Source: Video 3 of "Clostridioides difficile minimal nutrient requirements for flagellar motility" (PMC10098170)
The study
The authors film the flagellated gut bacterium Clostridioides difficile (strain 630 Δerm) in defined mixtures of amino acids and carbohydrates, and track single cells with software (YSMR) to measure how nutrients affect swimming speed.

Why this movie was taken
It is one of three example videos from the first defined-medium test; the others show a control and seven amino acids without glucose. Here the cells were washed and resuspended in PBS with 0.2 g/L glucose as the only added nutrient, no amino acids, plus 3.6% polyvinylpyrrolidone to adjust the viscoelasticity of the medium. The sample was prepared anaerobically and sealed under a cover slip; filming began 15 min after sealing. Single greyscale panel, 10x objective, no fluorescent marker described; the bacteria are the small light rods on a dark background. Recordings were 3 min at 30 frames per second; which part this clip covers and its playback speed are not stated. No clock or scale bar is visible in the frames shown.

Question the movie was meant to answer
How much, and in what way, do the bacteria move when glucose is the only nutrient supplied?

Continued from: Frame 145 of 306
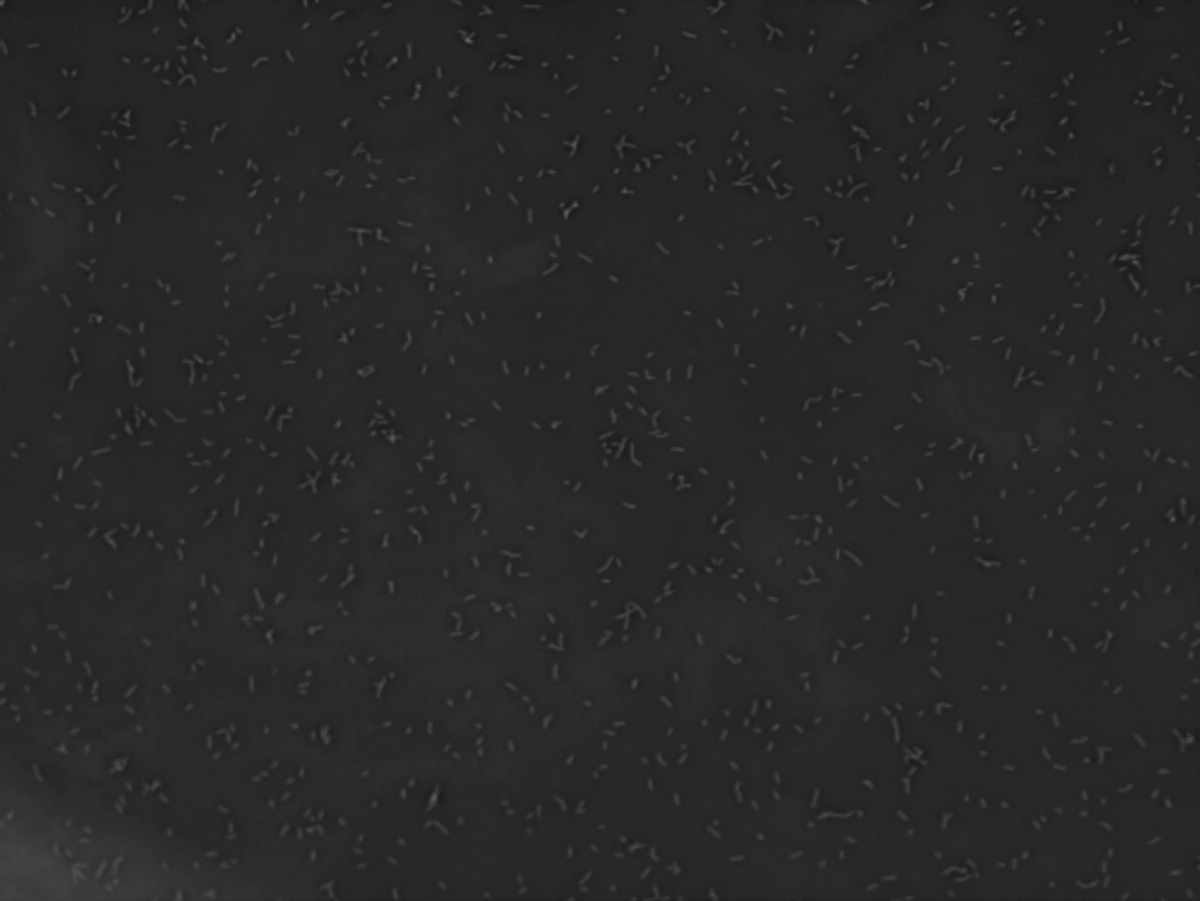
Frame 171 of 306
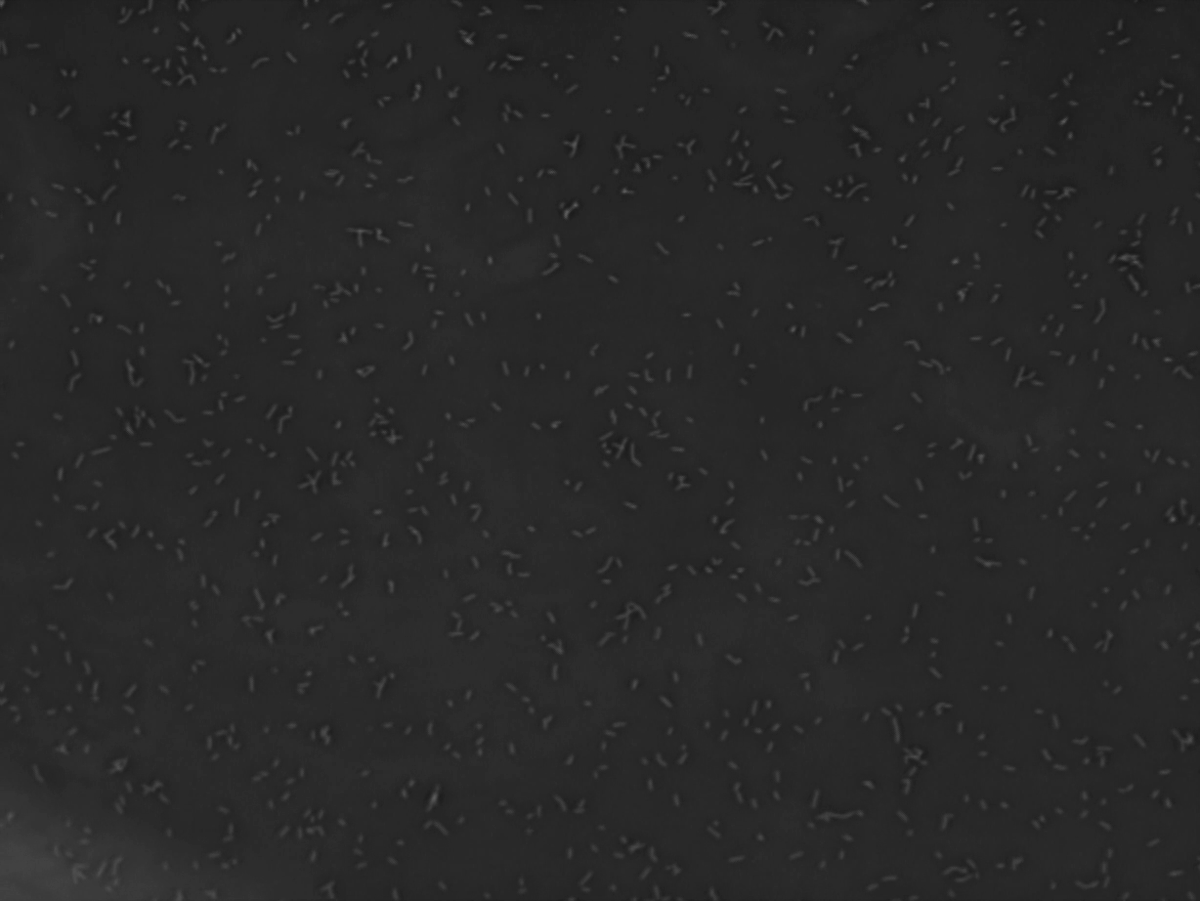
The near-central swimmer reverses and withdraws from the resting rod, moving back by about 0.8 of a body length in 0.9 s (if playback is real time). The V opens into two rods almost in line with a small gap. The swimmer backs out along its own axis and does not turn round, which fits flagella reversing their rotation rather than a cell drifting loose.

Below the centre, the longer swimmer continues forward over the cell in its way, which tilts as the contact tightens. The swimmer's thrust is probably turning it. The isolated rod continues its return run at about half a length per second. The short swimmer in the loose group and the rod that left the compact cluster come nearly to rest, and a rod begins to slip out from under the long wavy chain.

Almost all other cells and the branched clusters hold position and angle. Swimmers stop, reverse and continue beside motionless neighbours, so motor activity differs sharply from cell to cell in the same medium. Differences in stored reserves, in flagella surviving the wash, or in attachment could all account for this.

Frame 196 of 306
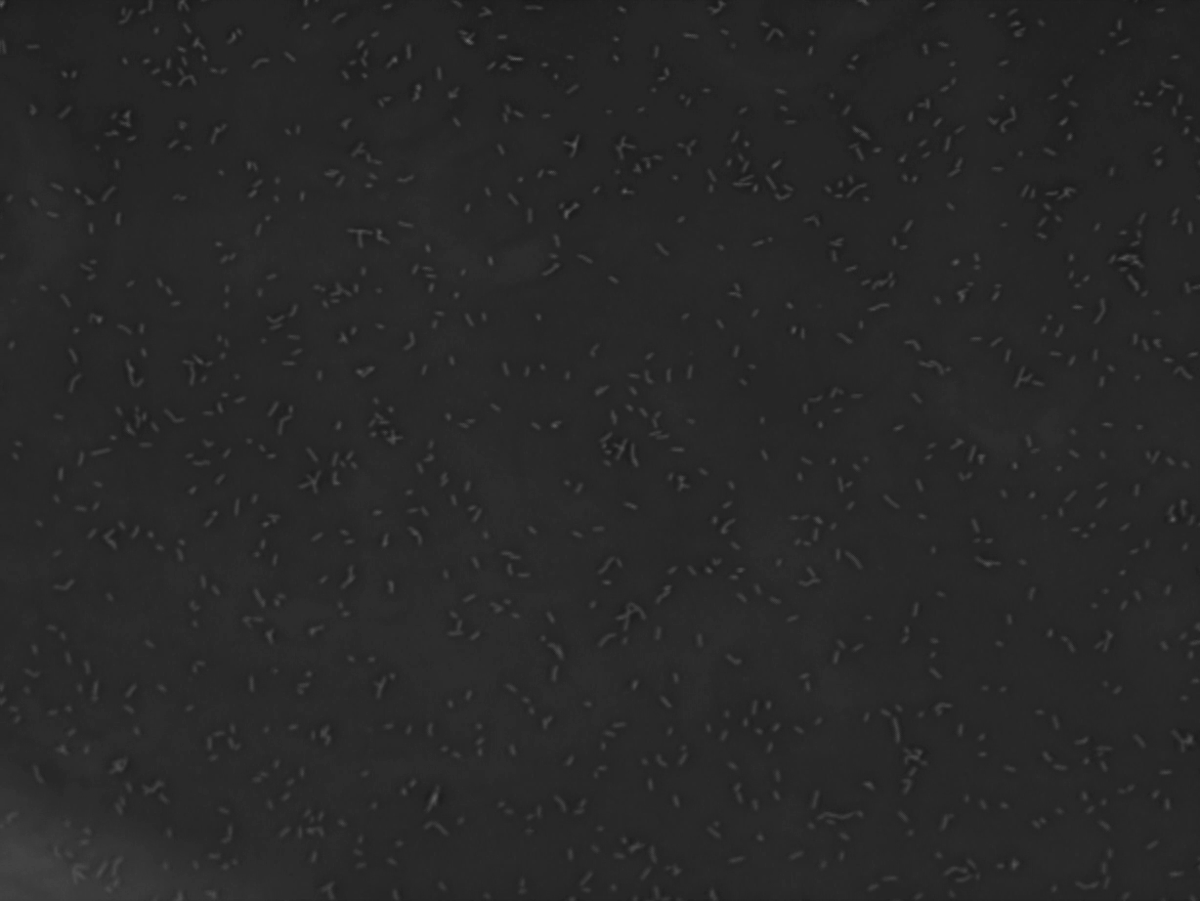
Below the centre, the longer swimmer drives on over the cell blocking it until the two lie almost in line as one bent outline, and the blocked cell is tilted well away from its earlier angle. This is one cell sliding across another and probably pushing it round, so what looks like a swing of one rod is a collision.

Near the centre, the other swimmer moves a further 0.6 of a body length away from the resting rod over 0.8 s (if playback is real time), leaving a clear gap. In the loose group, the short swimmer starts back the way it came without a U-turn. The isolated rod continues its return run, and a rod emerges fully from beneath the long wavy chain.

For a rod a few micrometres long, thermal motion in this polymer gives no such steady axial travel. These few motors are therefore receiving an ion gradient, whether from glucose or leftover reserves. Nearly all the other rods and every branched cluster remain in place, so that supply, or the means of using it, is lacking in most cells.

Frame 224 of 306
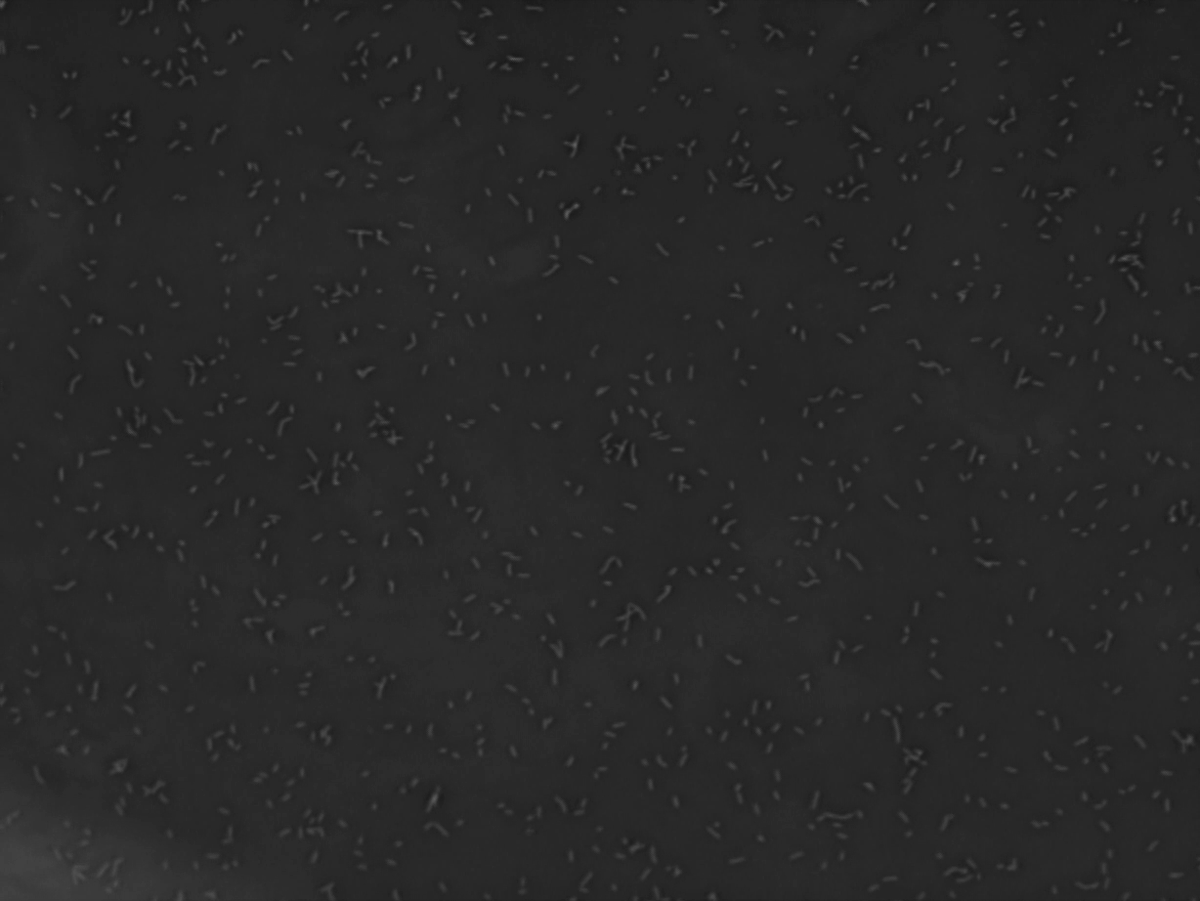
Below the centre, the longer swimmer reverses and starts to back out of its collision, so the single bent outline opens into a V again. The cell it ran over keeps most of its new tilt, which suggests that it was pushed round rather than rocking on a contact.

The other swimmers run backward too. The near-central one recedes by about three quarters of a body length over 0.9 s (if playback is real time), the short one in the loose group retraces about a full length, and the rod from the compact cluster moves back toward that cluster. Each had reversed after a stop and at its own moment, which favours cell-autonomous motor switching over a change in current. The rod that emerged beside the wavy chain also runs along it.

Nearly all other rods and the branched clusters keep position and angle. After roughly 7.5 s, only about six of some nine hundred cells have made runs I can follow over more than a body length or two. Several others shuttle along their axes by less than a length. Glucose, or what remained after washing, thus sustains propulsion in well under one cell in a hundred.

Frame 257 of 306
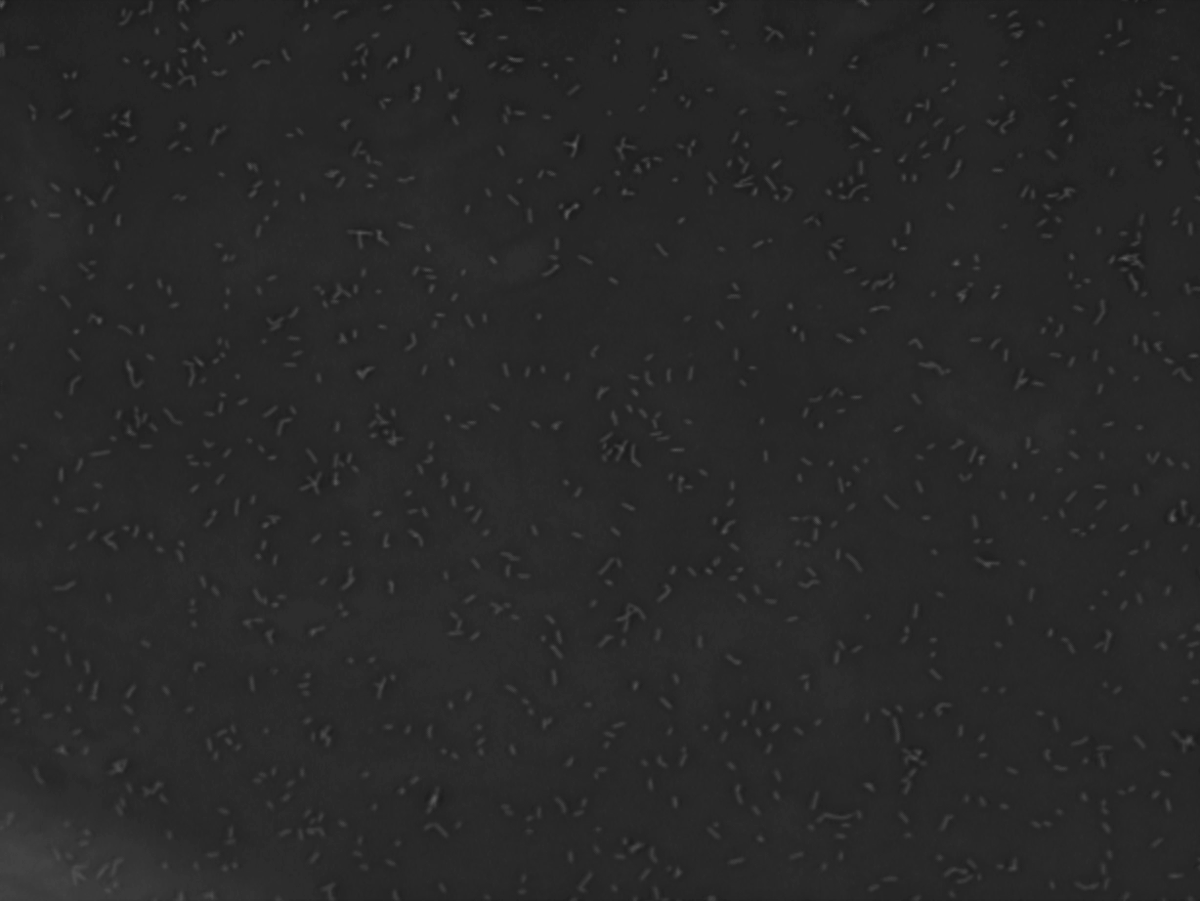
Below the centre, the longer swimmer withdraws from the cell it had run over, lies side by side with it by about mid-interval, and then clears its end. The two are now visibly separate rods, so the earlier V and bent outlines were an overlap between a swimmer and an obstacle. The obstacle stays where the collision left it, tilted by roughly 30° from its angle before contact.

Over about 1.1 s (if playback is real time), the near-central swimmer continues its return by about half a body length. The isolated rod and the rod returning to the compact cluster each cover about 0.8 of a length, and the small rod beneath the wavy chain runs about one length along it. Following a neighbour's side may simply be steric guidance.

All other rods and the branched clusters show little more than thermal wandering. The polymer clearly allows swimming, and the active cells are slower than the 6 to 13 µm/s medians measured for this strain with rich medium in the same polymer [PMC8333305], if cells are about 5 µm long. A partly energised membrane could explain the lower speed.

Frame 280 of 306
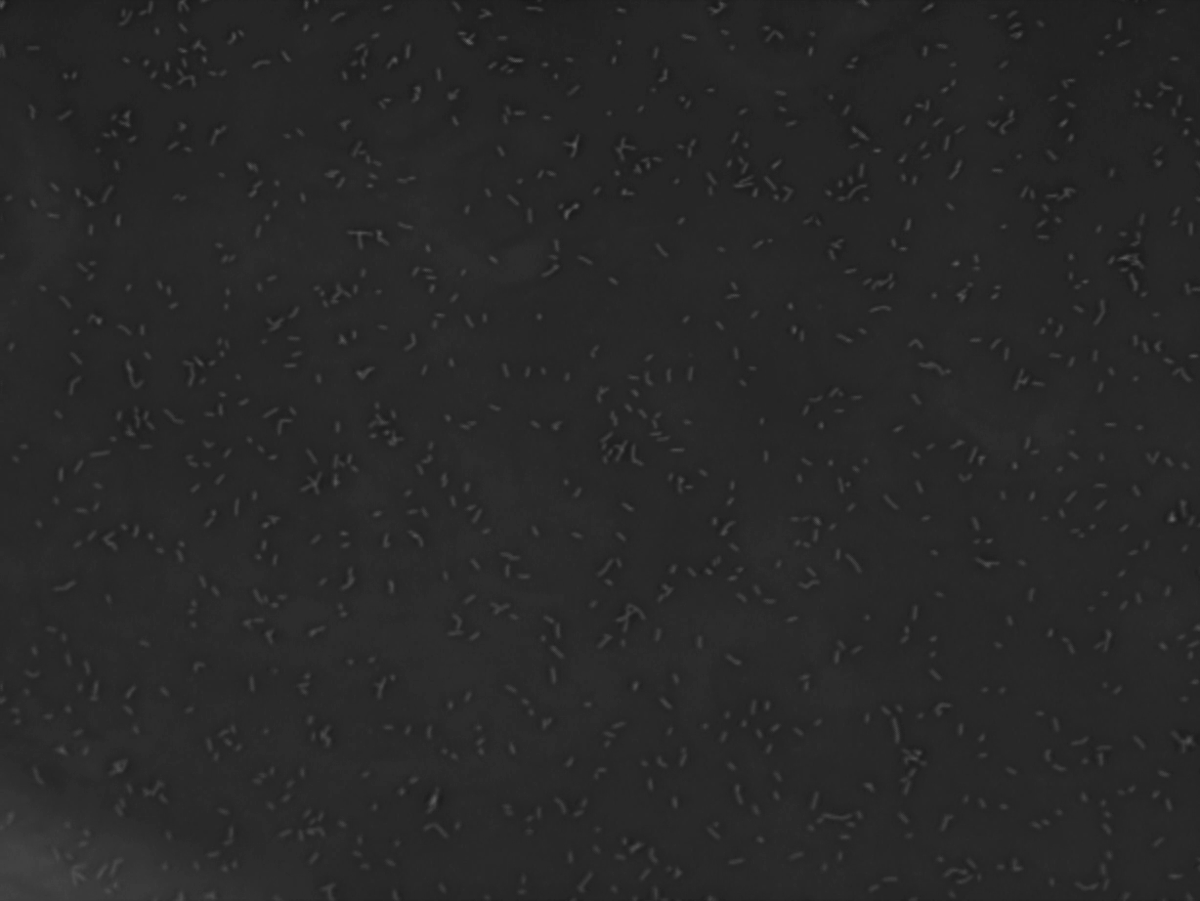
The longer swimmer below the centre continues backward, covering about 0.4 of its length over 0.8 s (if playback is real time) and bringing its leading end close to the small rod it passed on the way in. That small rod has turned part of the way back toward its first angle, so the swimmer probably rotates it in passing, by contact or by the fluid it drags. The obstacle it left behind stays put, hence the wider gap.

The near-central swimmer and the isolated rod each make another half length or so along their return runs. In the loose group, the short swimmer passes the small cell again, now on its way back. The rod that had been returning to the compact cluster nearly stops beside it.

All the other rods and branched clusters keep position and angle. After roughly nine seconds the same few cells account for almost all the travel, and I see no resting cell start a new long run. That points to a lasting difference between cells, in energy, flagella or attachment, more than to brief bursts shared out through the population.

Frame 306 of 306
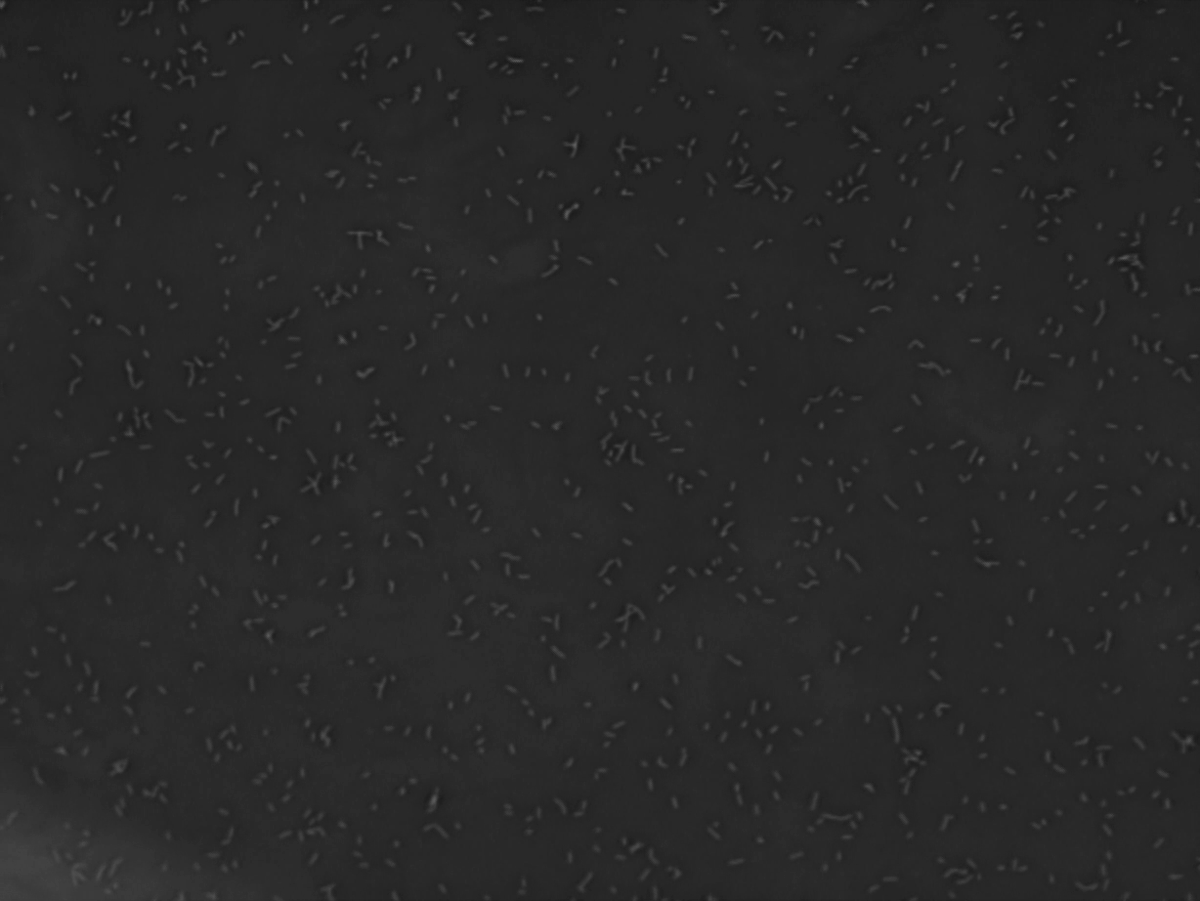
The glucose-fed population ends as it began, almost entirely at rest, with a very few active swimmers. Below the centre, the longer swimmer covers more than half its length and meets the side of the small rod, forming a T. The small rod has turned further as it arrives. The near-central swimmer, after running in, stopping and reversing, is almost back where it started. The isolated rod runs on, and the rod beside the compact cluster begins to move back again.

Over about ten seconds (if playback is real time), about six of some nine hundred cells run for two or more body lengths, in forward and backward legs along their axes. Around ten more shuttle by about one length. A typical cell strays by less than a quarter of its length, and all share a slow drift of about a third of a length that clusters follow too, so it is not swimming.

Thus cells given only glucose can still swim, but hardly any do. A membrane gradient too weak without Stickland substrates remains a plausible cause for the rest, but it is inferred, since ion gradients, ATP and flagella are not visible, and adhesion or flagella lost in washing could contribute.

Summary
*C. difficile* swims with flagella turned by membrane motors that draw on an ion gradient. Here only glucose fermentation and leftover reserves could maintain that gradient, since no amino acids were supplied for Stickland reactions. Throughout the clip (frames 1 to 306, about 10 s if playback is real time), nearly all of some nine hundred cells stay in place. A typical rod strays by less than a quarter of its length, and the branched clusters keep their arrangement. All cells share a slow drift of about a third of a length, which is not swimming.

About six cells do swim, along their own long axes, at up to about one body length per second, and around ten more shuttle by about one length. Near the centre, a rod runs some three lengths to a resting rod (frames 1 to about 95), slides over it into a V, stops, reverses, separates by about frame 171 and returns almost to its starting point. Below the centre, a longer rod runs in from frame 1, collides with another cell at about frame 130, slides over it until about frame 196 and apparently tilts it by about 30°, then backs out until frame 306.

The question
Very few bacteria move when glucose is the only nutrient, well under one in a hundred over more than a body length or two. Those that do alternate forward and backward runs with a stop but no turn, as this strain does in polymer [PMC8333305]. Frames 1, 64, 130, 196, 257 and 306 show the two best cases.

The study's two companion clips show what more activity looks like. In one, about four fifths of the cells that could be followed swim, typically above one length per second. In the other about a tenth move. The files do not say which is the control, but both contain more swimmers than this clip. That supports little benefit from glucose alone. Without a clock or scale, speeds in micrometres are estimates, and the movie does not show why most cells fail to swim.

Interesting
First, a few cells swim persistently beside motionless neighbours in the same medium. I am confident of the difference, less of its cause. In earlier work this strain was completely immotile in polymer and plain buffer without nutrients [PMC8333305], so glucose may power the few, but reserves could too. Flagellar staining, non-stick glass and a matched glucose-free sample would separate energy, flagellar loss and adhesion. Adding amino acids to the same cells would test recovery.

Second, swimmers reverse after running into other cells and also in open fluid. Contact might promote reversal, or the timing may be chance. I have low confidence with so few cells. Measuring run lengths with and without collisions in a well-fed sample would test it.

Third, some V-shaped forms are only swimmers crossing resting cells, as both collisions show. One other bent outline opens into two rods between about frames 171 and 224, which could be daughter cells parting or a loose contact. My confidence is low. Membrane and cell-wall dyes would show whether a shared septum joins the bent forms that persist.

